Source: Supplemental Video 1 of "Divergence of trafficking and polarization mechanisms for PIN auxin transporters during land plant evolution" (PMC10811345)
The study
The authors express GFP-tagged PIN auxin exporters from the mosses, liverworts and flowering plants (Physcomitrium patens, Marchantia polymorpha, Arabidopsis thaliana) in their own and in other species, and compare where the proteins go in the cell.

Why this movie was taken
It is a control for expression level. A Physcomitrium patens line carries Arabidopsis PIN1 fused to GFP under the β-estradiol-inducible XVE promoter (XVE::AtPIN1-GFP), filmed during short-term, weak induction. The filaments are moss protonemata. Single greyscale panel; brightness is taken to be AtPIN1-GFP fluorescence, though the channel is not labelled and some background or autofluorescence may contribute. The printed clock (Hr:min) gives induction time, from 03:00 to 22:00 over 58 frames, so about 20 min per frame if evenly spaced. The inducer dose for this movie and the scale are not stated.

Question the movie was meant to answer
When and where does AtPIN1-GFP signal appear in protonema cells during early induction, and how is it distributed within the cells over time?

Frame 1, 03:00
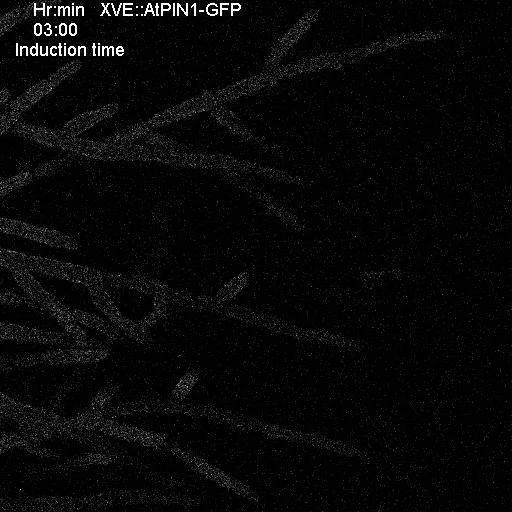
These moss protonemata are branching filaments one cell wide: each apical cell extends by tip growth and divides, while cells behind it put out side branches. Here they carry a switch for a foreign protein. In the XVE system, β-estradiol lets a constitutively made chimeric activator enter the nucleus and turn on its target promoter, in this case driving Arabidopsis PIN1-GFP. PIN1 is an auxin exporter with many membrane-spanning segments, so each new copy must be inserted at the ER and trafficked through the Golgi to the plasma membrane. In Arabidopsis tissues it is often concentrated on one face of the cell, which helps set the direction of auxin flow. Weak induction asks where moss cells send this protein while it is still scarce, before overproduction could swamp sorting.

At 3 h the cells show no convincing accumulation of AtPIN1-GFP. Main filaments and side branches carry a dim, grainy signal across their whole width, with no bright outline, cross wall or tip that would mark protein at the plasma membrane. This is probably mostly autofluorescence, perhaps from chloroplasts, though a little early GFP inside the cells cannot be excluded. A few short side branches are slightly brighter, which may reflect dense contents or better focus rather than earlier induction. This frame is therefore the baseline.

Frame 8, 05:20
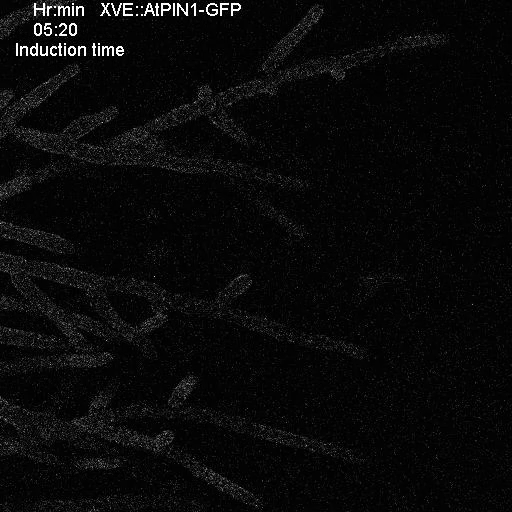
The protonemata are still growing and branching normally, while AtPIN1-GFP has only a first possible hint at the cell edge. Several cells behind the tips are making side branches: on the uppermost filament, faint bumps become distinct domes, and another swells to a rounded bud by 05:20 from the filament that runs just beneath the lower one. Each dome probably marks a new tip-growth site, where actin-guided secretion delivers membrane and wall material to a locally loosened wall. Main tips advance less than about one filament width in 2 h 20 min.

Overall brightness barely rises, so protein is still scarce. A few young side branches now show slightly firmer margins than interiors, most clearly on the uppermost filament. This could be the first AtPIN1-GFP reaching the plasma membrane after synthesis and secretion, but a focus shift could look the same at this noise level. No tip or cross wall is clearly enriched, so polarity cannot yet be judged.

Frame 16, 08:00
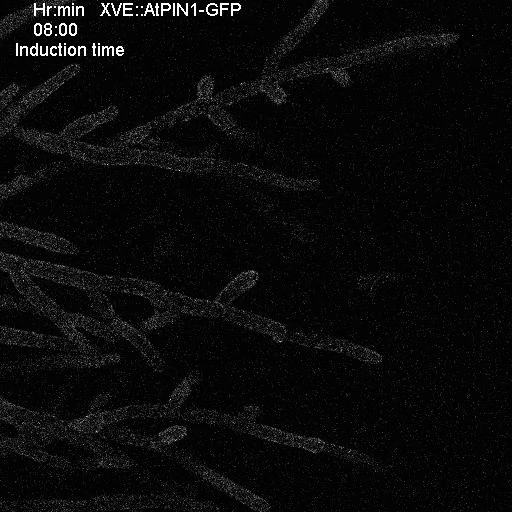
AtPIN1-GFP now probably reaches the cell surface in more cells, though still in small amounts. The margin hint recurs across successive time points, which makes a passing focus shift a weaker explanation. The side branch on the middle filament and the former bud beneath the lower filament, now a short cylinder, have edges brighter than their interiors, and parts of the main filaments show the same on both flanks. This fits newly made protein moving through the secretory pathway to the plasma membrane, while the grainy interior may combine autofluorescence with protein in transit. The rim runs along both flanks and around some tips, with no convincing enrichment at one face of a whole cell.

Growth continues: the domes on the uppermost filament have lengthened into short branches, and leading tips have advanced roughly a filament width. Bulges appear on the middle and lower filaments at the distal ends of subapical cells, where moss side branches normally start (PMC10259512). The middle filament's bulge is edged outward more brightly than the flank of its own cell, a first hint that secretion at a branch site may carry AtPIN1-GFP with it. Weak expression therefore has not visibly stopped tip growth or branching.

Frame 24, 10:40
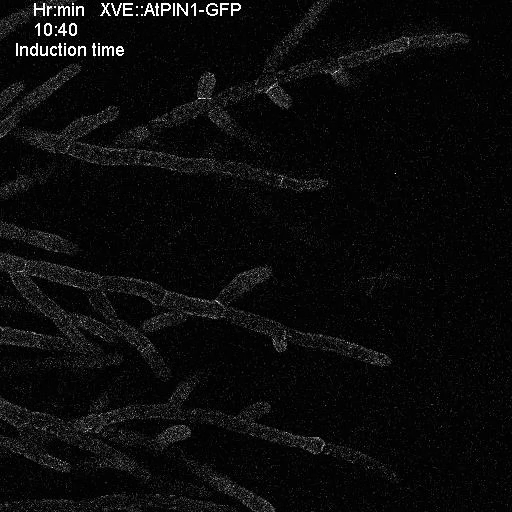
AtPIN1-GFP is now convincingly at the plasma membrane, and the cross walls between cells stand out most. The septum behind the lower filament's tip sharpens from about 08:20, and by 10:20 to 10:40 bright lines also mark the bases of several side branches and septa behind the tips of the upper filaments. Flanks are outlined more weakly, and leading tips show no clear enrichment.

The side branch below the middle filament has probably just divided: no line crosses it at 09:20, one does at 09:40 and 10:00, and it stays. That speed favours a new cell plate receiving AtPIN1-GFP over slow labelling of an old wall. Bright septa need not mean polar targeting, because two neighbouring plasma membranes lie back to back there, closer than light microscopy can separate, so signal roughly doubles. Polar sorting to one face also remains possible.

Growth continues. The middle filament's bulge becomes a short branch, its outer edge about twice as bright as its cell's flank, and the lower filament's more basal bulge lengthens too, while the swelling just behind that filament's last septum stays put. Most leading tips advance by less than a filament width and the lower one by about one and a half, with no visible arrest from this low PIN1 level.

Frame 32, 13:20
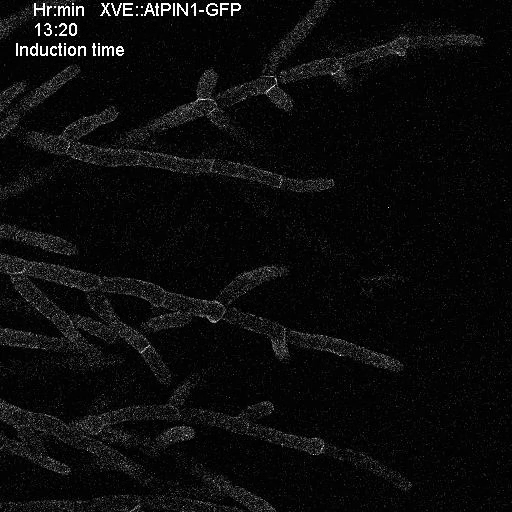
AtPIN1-GFP keeps accumulating at the plasma membrane, with cross walls and branch bases still strongest: septa along the upper filaments now form continuous lines, while flanks stay weaker and leading tips show no clear enrichment. The new septum in the side branch below the middle filament strengthens until about 11:40 and then holds, as expected if secretion went on loading AtPIN1-GFP into a young cross wall.

Near the middle filament's branch base, the distal end of the cell brightens and bulges on the side opposite the branch. Its outer edge becomes about three times as bright as the flank further back, while the cell surface there moves out by only a third of a filament width. That edge faces outside, so doubled membranes cannot explain it; local secretion at a new branch site is plausible, as is membrane seen obliquely. A similar bright-edged bulge forms at the distal end of the uppermost filament's youngest subapical cell. Main tips advance by up to about a filament width and the middle filament's young branch lengthens, so growth continues.

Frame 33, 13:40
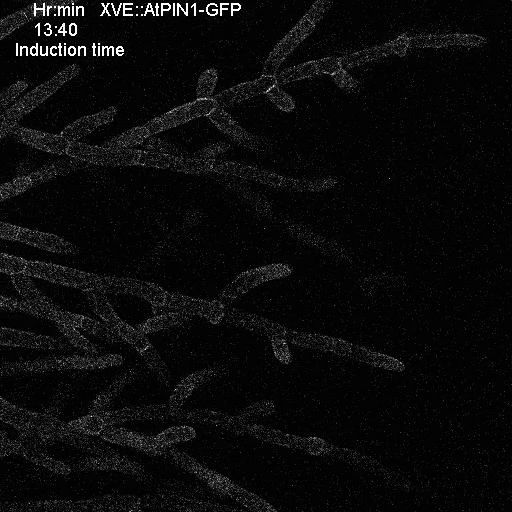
The cells probably did little in these 20 minutes; the optical section has moved to another depth. Whole filaments and long branches come into view together, far faster than tip growth could build them, while the septa near the middle upper filament's tip and behind the lower filament's tip fade. That fading is not evidence that AtPIN1-GFP was removed or degraded, and brightness cannot be compared directly across this step.

The new plane still supports cross-wall enrichment: AtPIN1-GFP marks the base of a side branch on the uppermost filament and the recent septum below the middle filament. Newly visible tips have grainy interiors and no bright cap. At several branch junctions rounded outlines appear, possibly branches or their basal walls seen nearly end-on. The bright outer edge on the middle filament's bulge has dimmed with depth, so the earlier suggestion of local secretion there is now less secure.

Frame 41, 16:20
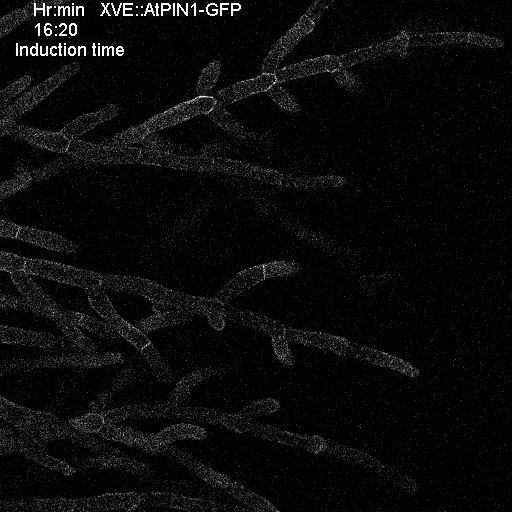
AtPIN1-GFP builds up at the distal ends of subapical cells, most clearly on the uppermost filament. Some of these outlines came into view with the new plane at 13:40, but they keep strengthening afterwards. Within each of these cells the flanks are about one and a half to two times brighter near the distal septum than at the basal end, and they drop again just across the septum, in the next cell. A flank is a single outer membrane, so the septum's two membranes cannot account for this, and a simple tilt out of focus fits poorly with such a sudden drop. The cells probably deliver or retain more protein distally, although branch bases lie there too and curved walls add signal. Tips still lack a bright cap.

Cells are dividing. The middle filament's curved side branch gains a line at about 14:40 to 15:20 that becomes a sharp lasting septum, and at 16:20 a line first crosses the uppermost filament's apical cell; both are probably cell plates receiving new PIN1. The middle filament's bulge has become a protruding dome, which supports its reading as a branch site. Growth is uneven: the uppermost and middle tips advance about one filament width or slightly more, the tip between them about half, and the lower tip hardly moves.

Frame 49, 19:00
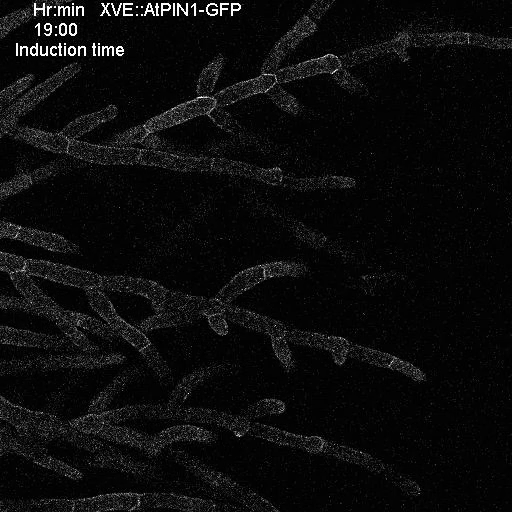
The protonemata go through a round of probable divisions. The middle filament's dome has no basal wall through 17:20, then a line crosses its base at 17:40 and is bright by 18:00, closing off a branch. Septa also appear behind the middle filament's leading tip from about 16:40 and in a side branch at the lower left of the colony, near its older end, at 17:40; the line across the uppermost filament's apical cell strengthens until about 18:00. Such rapid appearance favours new cell plates receiving AtPIN1-GFP over slow labelling of old walls, though focus may contribute. The middle filament's tip slows to about half a filament width over the interval, roughly when it divides, while the subapical swelling behind it grows into a new dome.

AtPIN1-GFP marks outer edges at distal ends in three places: the shoulder of the uppermost filament's third cell, a small bulge opposite a lower-filament branch, whose edge is about four times as bright as its cell's flank, and the distal end of the filament just below the uppermost, where a low dome is rising. Paired membranes cannot explain these edges, so local secretion or distal targeting is plausible, though curvature could add signal. Tips lack bright caps. The uppermost tip leaves the view still advancing.

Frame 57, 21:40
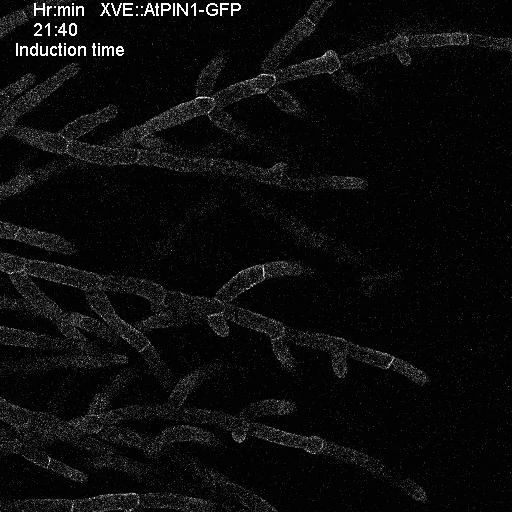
The outer edges where AtPIN1-GFP was concentrated are now turning into branch sites. The lower filament's small bulge swells into a rounded dome whose whole rim stays bright, about twice or more the flank of its cell. The uppermost filament's third cell pushes out a knob at its bright distal shoulder, and the low dome on the filament below it grows taller with a bright outer edge. On the uppermost and lower filaments the edge was bright for hours while the surface hardly moved. This favours local secretion at sites of future outgrowth, and the signal weakens somewhat as the membrane expands, probably by dilution, though curvature and focus still contribute.

The septum behind the middle filament's tip strengthens into a continuous line, consistent with a recent cross wall still gaining protein, and the septum in the lower-left side branch persists and brightens in the same way. In the uppermost filament the cell just behind its newest septum is now outlined, more strongly at its distal end.

AtPIN1-GFP remains low and grainy at growing tips, without caps. The middle filament's subapical dome has become a short branch while its leading tip nearly stops; the lower tip and the one just below the uppermost filament still creep forward. Outgrowth thus continues despite accumulating PIN1.

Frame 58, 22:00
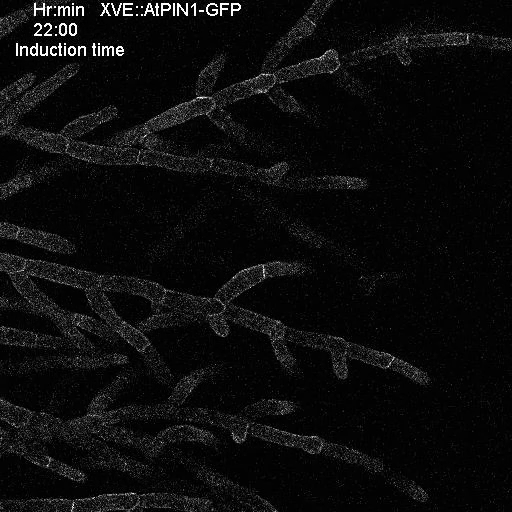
The cells probably changed little in these last 20 minutes. AtPIN1-GFP remains at the plasma membrane, and the main tips in view move barely, if at all. Several cross walls along the upper filaments and the curved wall at the middle filament's branch junction become clearer together, while the septum behind the middle filament's tip weakens. Such mixed, simultaneous changes fit a slight focus shift better than a burst of secretion or protein removal. The lower-left side branch keeps the septum it has shown since 17:40, supporting a real new wall.

Over the whole movie, surface signal is tentative from about 5 to 8 h and convincing by about 10 h. It is strongest at cross walls, branch bases and the distal shoulders of subapical cells, with weaker flanks and no bright caps on growing tips. The moss's own PINA, by contrast, concentrates at the tip of the apical cell (PMC10259512), so even at low expression AtPIN1 does not visibly adopt that pattern. Paired membranes explain part of the cross-wall brightness, but not the flanks, which in most subapical cells are brighter distally than basally. That bias suggests delivery or retention near distal ends, where branches form; which side of each septum carries more protein remains unresolved.

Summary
Protonemata extend by tip growth and divide, and subapical cells start branches at their distal ends. Estradiol induces AtPIN1-GFP, which must pass from the ER through the secretory pathway to reach the plasma membrane. At 03:00 the cells show only a dim grain, probably largely autofluorescence. A surface rim is tentative from 05:20 to 08:00 and convincing by about 10:20 to 10:40, when cross walls and branch bases stand out. The change at 13:40 is mostly a focus shift.

By 16:20 to 19:00, subapical cells of the uppermost filament are outlined, most strongly at their distal ends. New septa appear abruptly in several places: a side branch at 09:40, the uppermost and middle apical cells at 16:20 to 16:40, and the base of the middle filament's dome and a lower-left side branch at 17:40, all probably divisions. By 21:40 some bright outer edges have swelled into domes or knobs. Leading tips advance about four to five filament widths over 19 h where they can be followed. They do so unevenly: the middle tip slows after it divides and the lower one pauses around 14 to 17 h, while the uppermost accelerates until it leaves the view. There is therefore no common slowing as AtPIN1 accumulates, though no untreated filament is available for comparison.

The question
The movie answers this partly. Timing is fairly clear: there is no convincing surface signal at 03:00, only hints at 08:00, and clear plasma membrane labelling by about 10:40. Distribution is also fairly clear at cell scale: AtPIN1-GFP lies at cross walls, branch bases and distal shoulders, more weakly on flanks, and without a bright cap on growing tips, where the moss's own PINA concentrates (PMC10259512). Within most subapical cells measured near the end (11 of 14), flanks are brighter at the distal than at the basal end, often 1.5 to 2.5 times. This bias is absent at the start and is not explained by paired membranes. Whether it is true polar targeting is not settled: branches form at the same ends, two membranes merge at each septum, curvature and focus alter brightness, and tips are dim enough that weak enrichment could be missed. Onset is approximate because early signal is close to background.

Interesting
1. A bright outer edge preceded marked outgrowth on the lower filament, where it stood out for about three hours while the surface hardly moved, and at the uppermost filament's third cell; it accompanied the first swelling at the middle filament's branch base and the dome on the filament below the uppermost. AtPIN1 may be delivered with secretion to future branch sites. Confidence is moderate, since curvature may contribute. Test: z-stacks comparing AtPIN1-GFP with an inert membrane marker and a labelled exocyst subunit.

2. The septa in the side branch (09:40), at the middle filament's dome and in the lower-left side branch (17:40) appeared within one or two frames, suggesting that new PIN1 enters the cell plate. Confidence is moderate. Test: image faster with a phragmoplast microtubule marker, and block secretion with brefeldin A.

3. Neighbouring cells differ in brightness, but not simply by age: late in the movie older subapical cells of the uppermost filament outshine younger ones, whereas at 10:40 the youngest subapical cell was brighter than those just behind it. Focus, induction or turnover could each differ between cells. Confidence that any one explains it is low. Test: estradiol-induced free GFP for promoter response, photoconvertible AtPIN1 for turnover, and z-stacks normalised to a constitutive membrane marker.

